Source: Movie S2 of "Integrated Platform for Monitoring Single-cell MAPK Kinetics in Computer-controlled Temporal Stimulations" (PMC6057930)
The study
The authors combine a FRET biosensor with a computer-controlled microfluidic device to follow ERK activity in single living cells while growth factor or inhibitor is switched on and off.

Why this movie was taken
It records the sustained-stimulation experiment, 25 ng/ml EGF. Starved HEK293 β5 cells stably express EKAR2G1, which reports ERK activity in the cytosol. Colours show the FRET/donor emission ratio; no colour scale is given, but warmer colours presumably mean a higher ratio. Left: whole field, 20x air objective. Right: three enlarged cells; the panels "Cell 1" and "Cell 2" seem swapped relative to boxes 1 and 2. "+EGF" marks EGF in the medium. The clock (apparently min:s) runs 00:00 to 64:00, about 2 min per distinct frame. Scale bars 20 µm.

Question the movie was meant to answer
How does ERK activity in individual cells behave over time before and during EGF stimulation, and how do cells compare?

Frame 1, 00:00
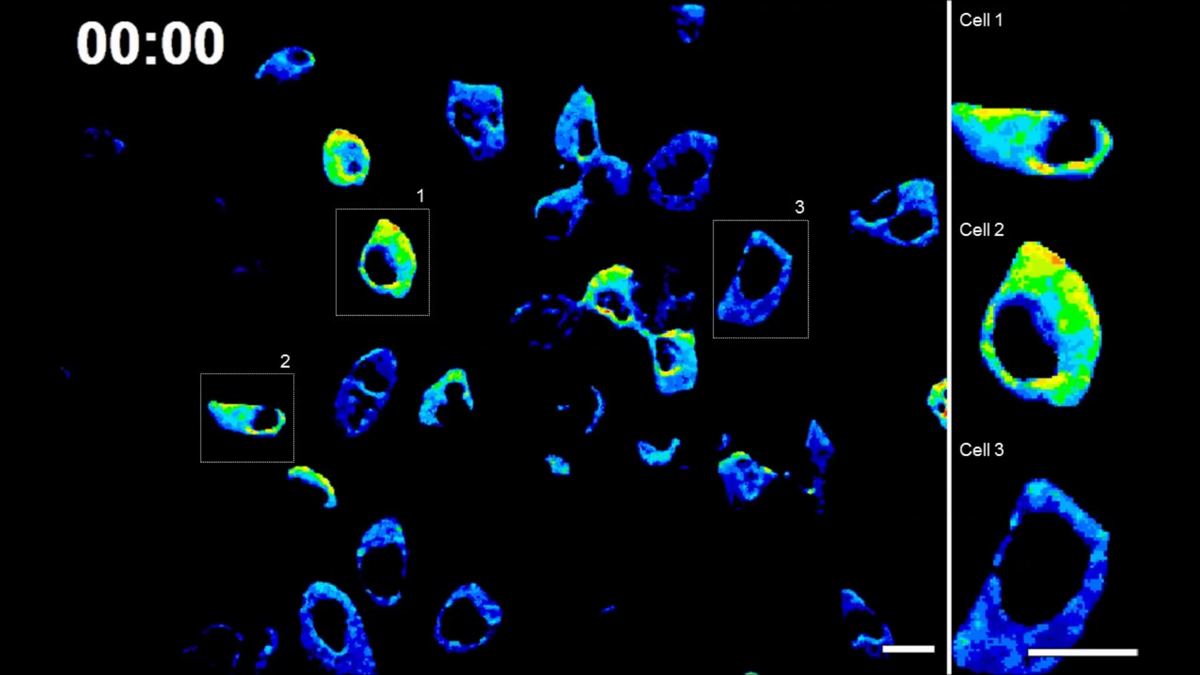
These HEK293 cells carry EGF receptors wired to a kinase relay. When EGF binds, receptors pair and phosphorylate each other, recruit Grb2 and SOS, load Ras with GTP and drive Raf, MEK and then ERK; phosphatases and ERK's own inhibition of upstream steps pull activity back down. EKAR2G1 reads the output: ERK phosphorylates its substrate peptide, the sensor's phospho-binding domain clasps that site, and the two fluorophores come closer, raising FRET. Phosphatases reverse this, so the ratio reflects the balance of ERK and phosphatase activity. The sensor is kept in the cytosol, leaving nuclei as dark ovals within signalling rims. The experiment asks how each cell's ERK responds when EGF arrives and stays.

No EGF is present yet, and the starved cells do not share one baseline. Most, including boxed cell 3, sit at a low ratio, as expected with little receptor drive, whereas boxed cells 1 and 2 and a few others are clearly higher. Residual or spontaneous ERK activity could explain this, but so could differences in phosphatase activity or in sensor signal and background. The patchiness within the brighter cells, strongest toward some edges, is weak evidence for local ERK activity, because thin, dim cytoplasm gives unreliable ratios.

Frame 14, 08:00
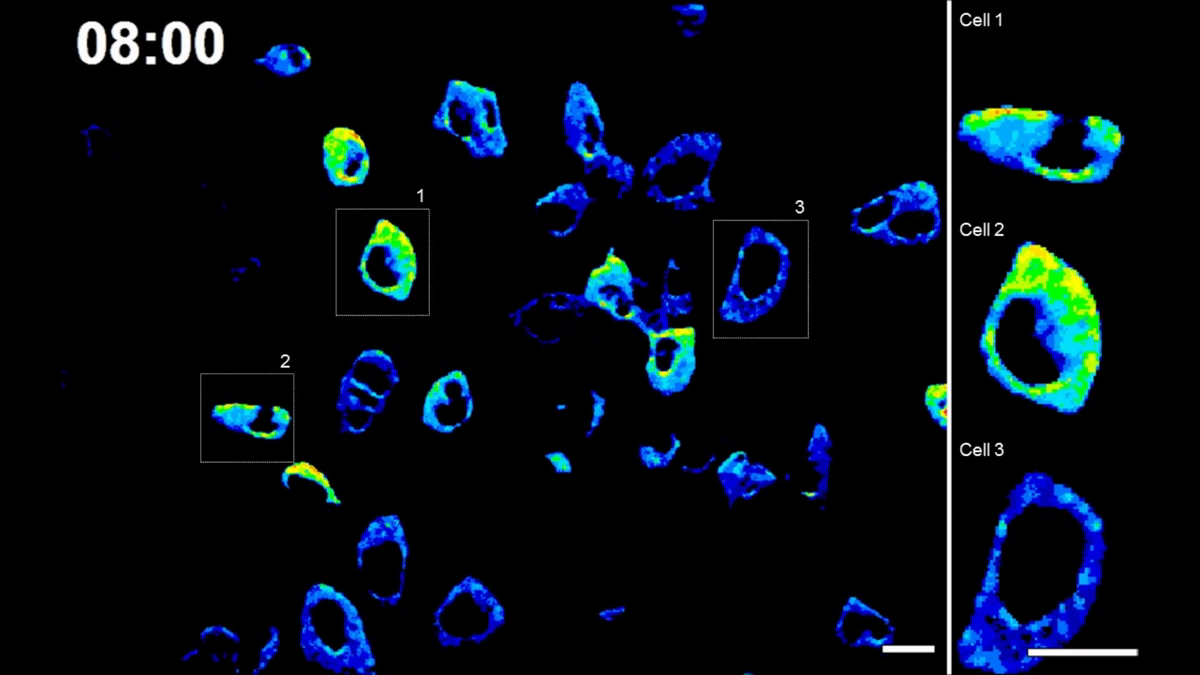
Most cells are still at their unstimulated set points, with no EGF marked, but one shows activity moving on its own. In the crescent-shaped cell just below box 2 the ratio climbs from about 04:00 to 08:00 while its neighbours stay level. A small spontaneous ERK pulse would do this: in a companion recording from the same study, unstimulated cells flicker within minutes and the MEK inhibitor U0126 damps this. A change in the thickness of its thin cytoplasm is the main rival.

Boxed cells 1 and 2 stay high and cell 3 stays low, so the spread in baseline is a lasting property of each cell rather than frame-to-frame noise. Steady differences in Ras–ERK drive, phosphatase level or sensor offset all remain possible. The slight dimming of the three boxed cells is close to ordinary flicker.

The cells shift and reshape their edges modestly. Their high rims often face the same way, and in the companion recording such rims persist with MEK blocked, so they probably reflect channel misalignment rather than polarised ERK.

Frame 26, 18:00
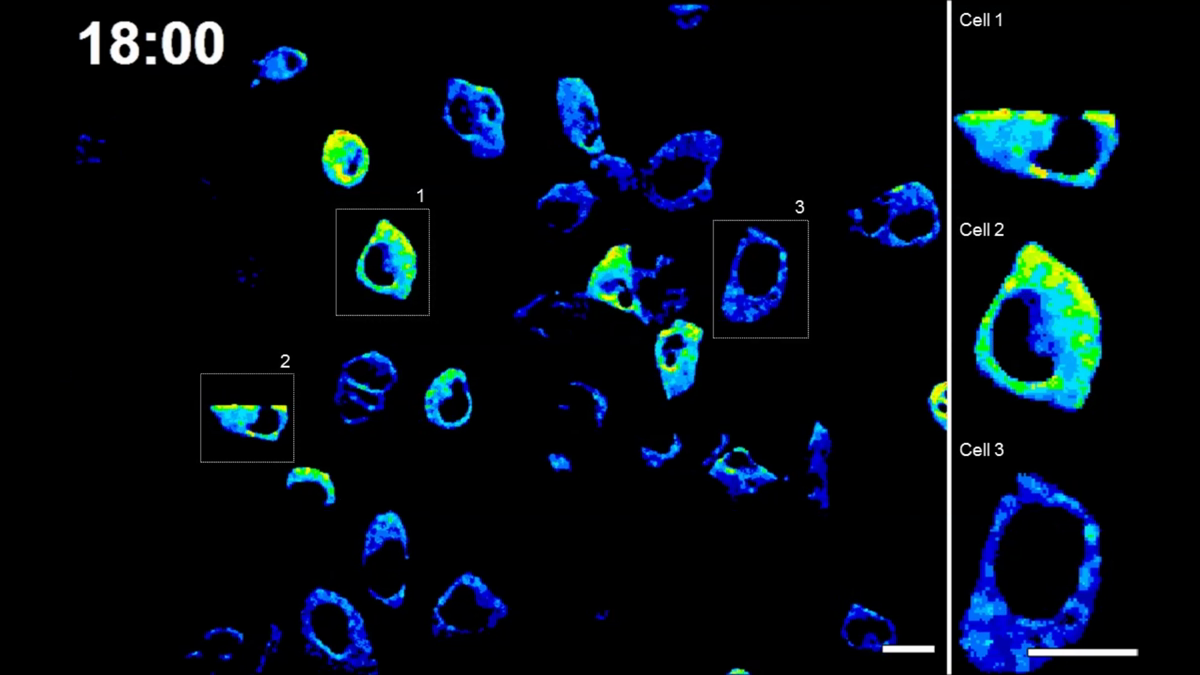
The starved cells are still holding their resting balance between ERK and its phosphatases, with no EGF marked. The exception is the cell just below box 2, whose ratio falls back by 14:00 to about its 04:00 level, completing what looks like a small spontaneous pulse of roughly ten minutes. The top cell of the upper cluster also brightens a little around 14:00 and settles again. Boxed cells 1 and 2 stay high and cell 3 low; cell 3 rises slightly at 14:00–16:00, which speaks against steady bleaching.

EKAR2G1 can typically follow ERK within minutes, so 18 minutes of near-constant ratios in most cells suggests that kinase and phosphatase action is steady there, with no shared pulse. It cannot say whether the high cells truly have more active ERK or just a higher sensor offset; their response to EGF may help.

The cells remain modestly motile. The thin link between the two central high-ratio cells disappears, perhaps by retraction or by becoming too thin to detect, without a clear ERK change in either. The straight edge on boxed cell 2 is probably a masking or alignment effect.

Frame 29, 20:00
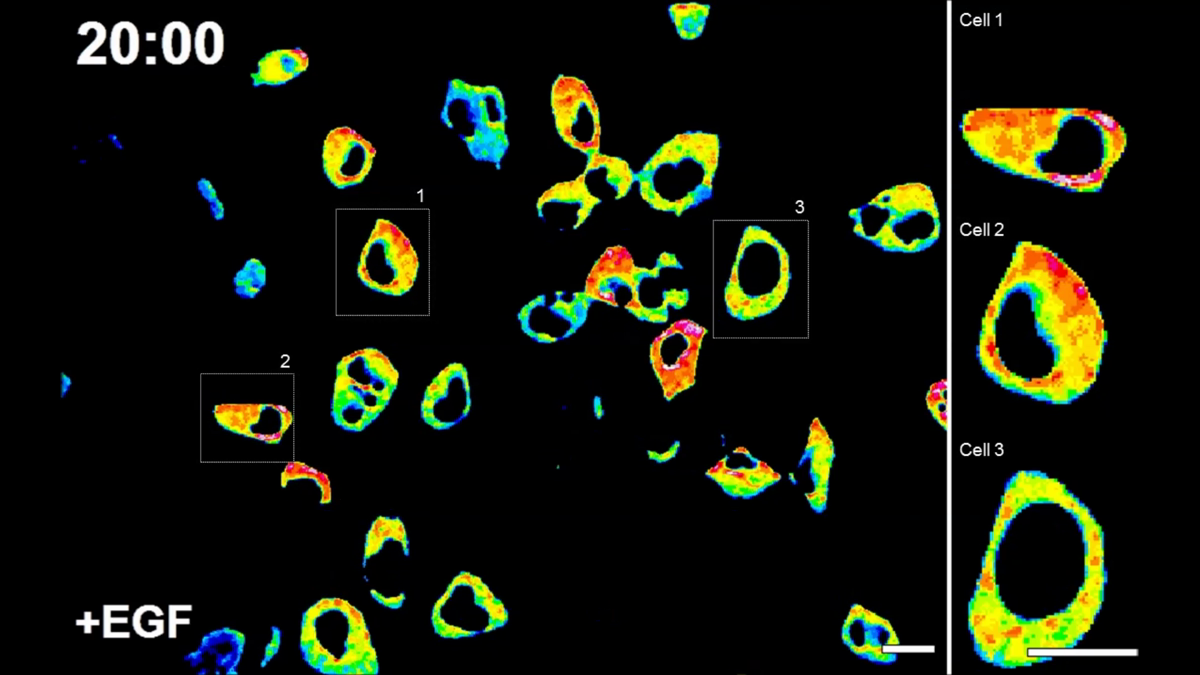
The EGF–Ras–ERK relay is now switching on across the population. In the first frame marked +EGF, nearly every cell's EKAR2G1 ratio has jumped within one two-minute interval, far beyond the earlier baseline flicker. That is fast enough for receptor-driven phosphorylation running ahead of the phosphatases, without new gene expression.

Boxed cell 3 climbs from the bottom of the range to well up it, so its low baseline was not a failure to respond. Boxed cells 1 and 2 also rise, so their resting ERK or sensor was not saturated. They remain above cell 3, compatible with either a sensor offset or greater ERK activity. Responses are uneven: one cell in the upper field gains only modestly although the cells on both sides of it jump fully, so fewer receptors or stronger phosphatases seem likelier than late arrival of EGF. The cell level with box 2 also gains less than most.

The rise fills most of the cytosol rather than one edge. Fragmentary cells now show fuller outlines, while boxed cells 1–3 barely change in area; the lowest ratios are drawn as black, so rising ERK activity probably carried hidden cytoplasm above that floor.

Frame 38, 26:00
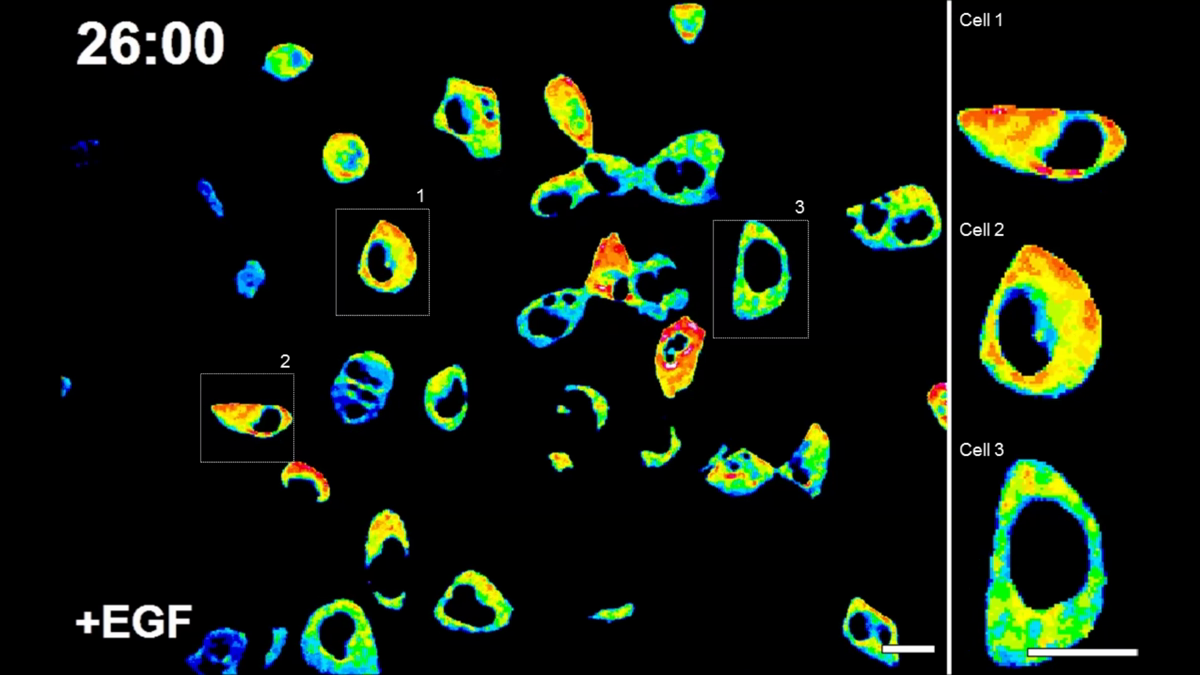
The ERK response is now starting to adapt, although +EGF is still marked. The population broadly holds its high ratio at 22:00; then most cells fall through 24:00 and 26:00, at different rates. All three boxed cells lose a similar share, about a fifth to a quarter or slightly more of their gain. The cell with several dark compartments to the right of box 2 has already lost well over half, while the lower-right cell and the one above the large lower-edge cell have hardly fallen. Such uneven timing argues against uniform bleaching or a shared focus shift.

Phosphatases must now outpace ERK on the sensor. Likely brakes, known from other work, are feedback from ERK to Raf and, through RSK2, to SOS, plus EGF receptor internalisation [PMC9189677]. Newly made phosphatases are modelled as acting over hours [PMC4670727], too late to start this decline.

The modest responder in the upper field climbs by 22:00 and stays raised, so its weak first response was largely a delay.

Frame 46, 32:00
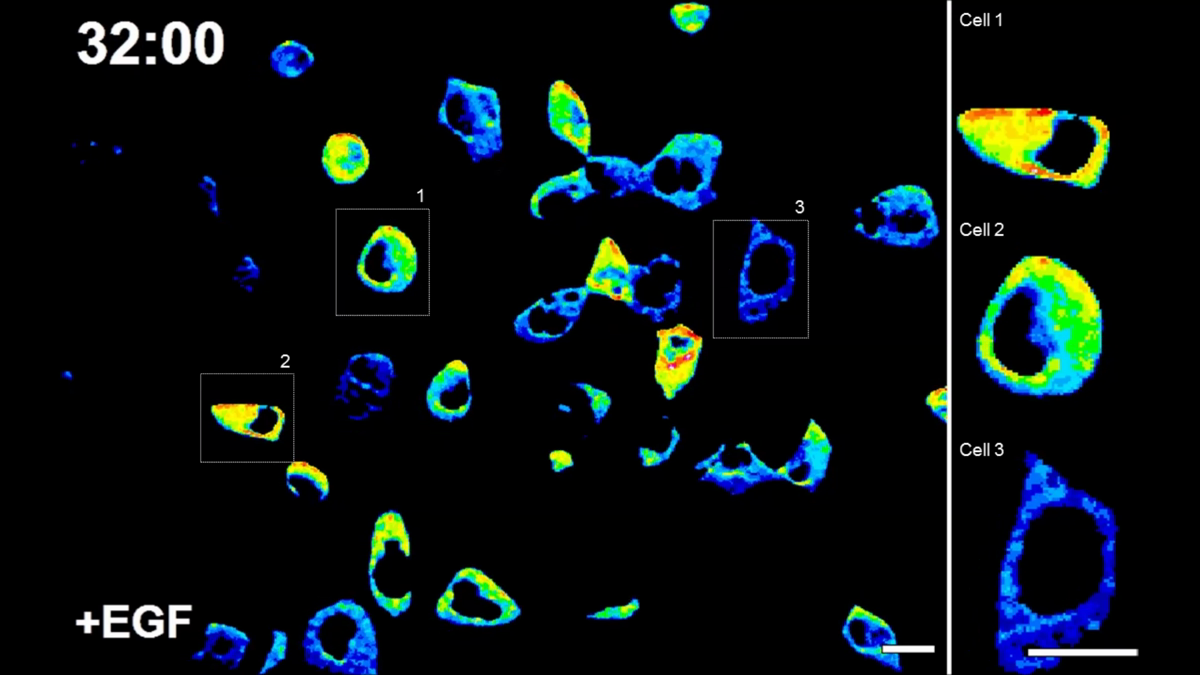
ERK activity keeps falling in most cells although EGF is still marked, so about twelve minutes after the rise the response looks like a transient pulse; the typical cell keeps only about a third of its gain. Boxed cell 3 declines at every two-minute step to its pre-EGF level, and boxed cell 1 also comes back close to its own, higher, resting ratio. The cell to the right of box 2 reaches the bottom of the range. Phosphatases have therefore stripped most of the EGF-induced phosphate from the sensor there, consistent with feedback and receptor internalisation shutting off upstream drive. A peak that nearly returns to baseline in 10–15 minutes is also known from PC-12 cells given high EGF [PMC4670727].

Boxed cell 2 falls only slightly, so it adapts more slowly than cells 1 and 3. In the central cluster, a high cell adjoins a low one, so differences probably lie within cells rather than in EGF supply. The cells have kept much of their resting order since EGF arrived, supporting a persistent sensor offset or basal ERK difference.

Low-ratio cells become fragmentary as they decline, as expected if their cytoplasm drops back below the display floor.

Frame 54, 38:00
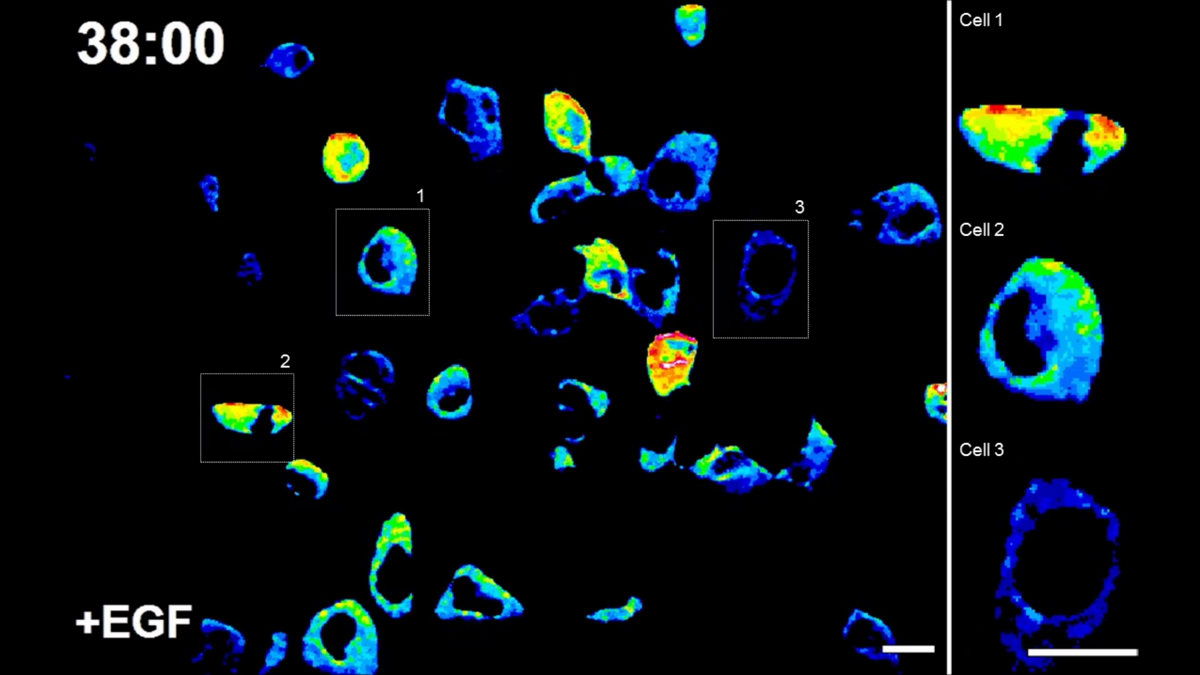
The shared ERK decline is ending and the cells now part ways: most settle near their resting ratio, while several regain activity with EGF still marked. Boxed cell 3 falls to the bottom of the displayed range by 34:00–36:00 and stays there, so phosphatases have probably erased most of its EGF-induced sensor phosphorylation. Boxed cell 1 sinks below its own pre-EGF ratio before levelling off; its still fairly high ratio is therefore no sign of ERK held up by EGF. Boxed cell 2 loses only about a fifth of its gain and stays clearly above rest.

By contrast, the large cell at the lower edge climbs at 36:00 and again by 38:00, the brightest central cell rises from 34:00, and the top cell of the upper cluster turns up by 38:00. The adjacent central high cell falls back to about its resting ratio at 36:00 and then rebounds by far more than its resting flicker, so ERK has probably begun a second rise there. Such opposite trends argue against uniform bleaching or EGF loss. Renewed Ras–ERK drive, from relaxing feedback or recycled receptors, is possible; in the brightest cell, its more compact shape could also raise the ratio.

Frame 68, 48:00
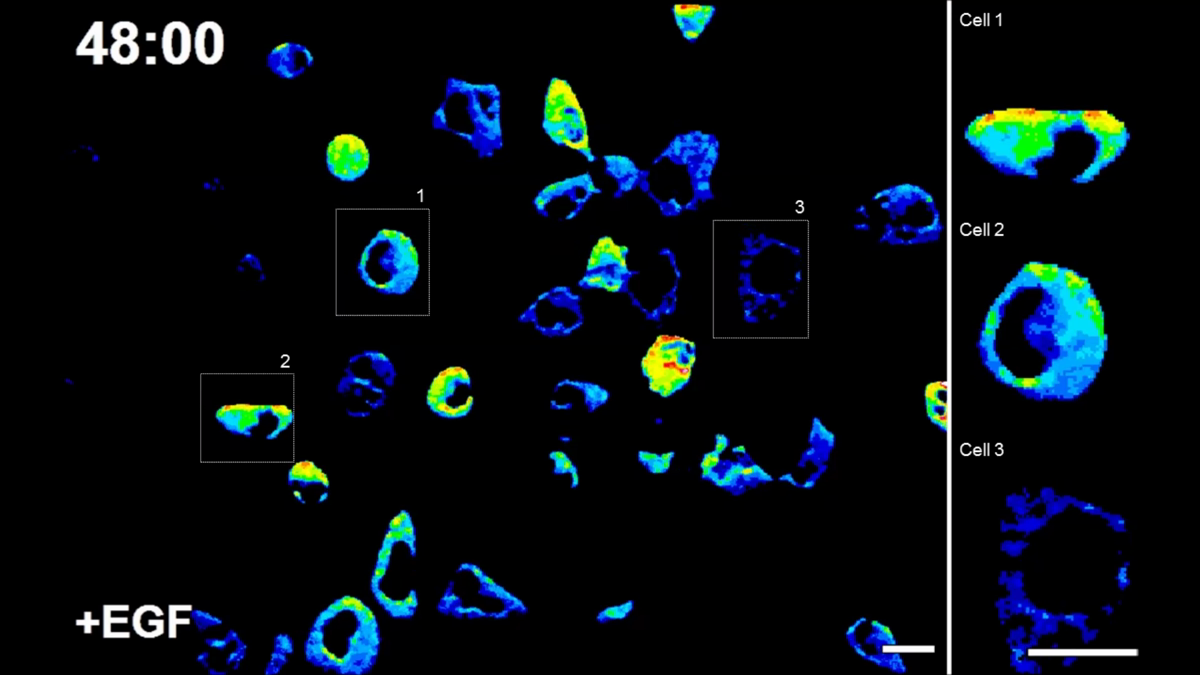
ERK is now pulsing in individual cells rather than adapting smoothly everywhere. The central high cell climbs to a peak around 40:00–42:00, then falls back to about its resting ratio by 48:00. All four cells of the upper cluster rise and fall over similar times, as does the cell at the lower right. The cell just below box 2 peaks slightly later, at 44:00, while the cell to the right of and level with box 2 climbs from 42:00 and is still high at 48:00.

Renewed Ras–Raf drive followed by delayed negative feedback could produce such pulses. Several crest about 20 minutes after EGF arrived, including cells far apart, so a rhythm set in each cell by the common start may explain the timing as well as signalling between neighbours would. A shared focus change is less likely, because other cells stay flat.

Boxed cell 3 stays at its floor and cell 1 stays steady below its resting ratio, suggesting balanced kinase and phosphatase activity. Cell 2 rises briefly at 40:00, then declines overall, showing that it does adapt, only slowly. The brightest central cell also falls, and the lower-edge cell slowly loses the activity it had regained.

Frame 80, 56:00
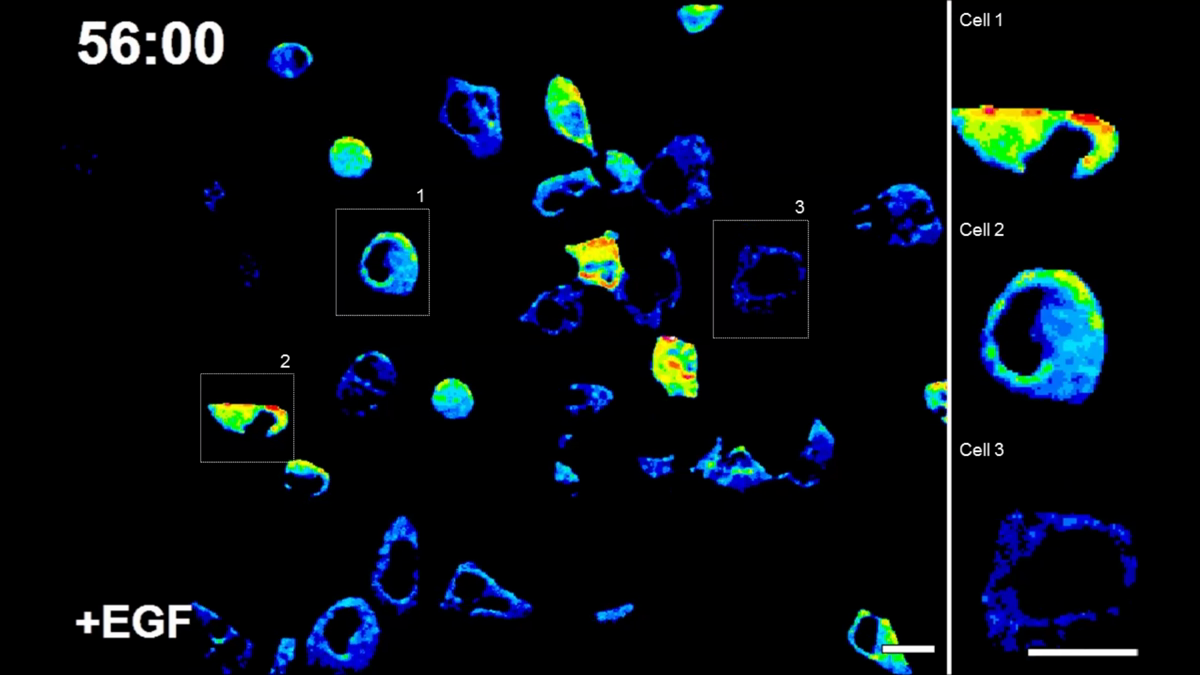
ERK is now firing repeat pulses in some cells under continuous EGF, which supports a relaxing and re-engaging feedback loop. The central high cell bottoms out at 50:00–52:00, slightly below its resting ratio, then climbs steeply by 56:00, though not to the height of its 40:00–42:00 peak. The lower-right cell also rises again. In the upper cluster the top cell crests a second time around 52:00 and the small middle cell at 54:00, about 12 minutes after their previous peaks, while the right-hand cell sinks to its floor. Two peaks do not prove a regular oscillator, but negative feedback that decays and lets Ras–Raf drive rebuild would fit. The low cell beside the central one stays near its floor, so this pulse does not obviously spread to that neighbour.

Boxed cell 2 rises from about 52:00, so its earlier decline was at least partly a dip, although it also flattens and shifts. Meanwhile the lower-edge cell and the one above it fall to about their resting ratios, while cells 1 and 3 hold steady.

The cell level with box 2 rounds up and its dark nuclear area fills with sensor by 54:00, before its ratio drops at 56:00. Nuclear envelope breakdown before mitosis is possible, but so is rounding that places cytoplasm over the nucleus, or a focus change.

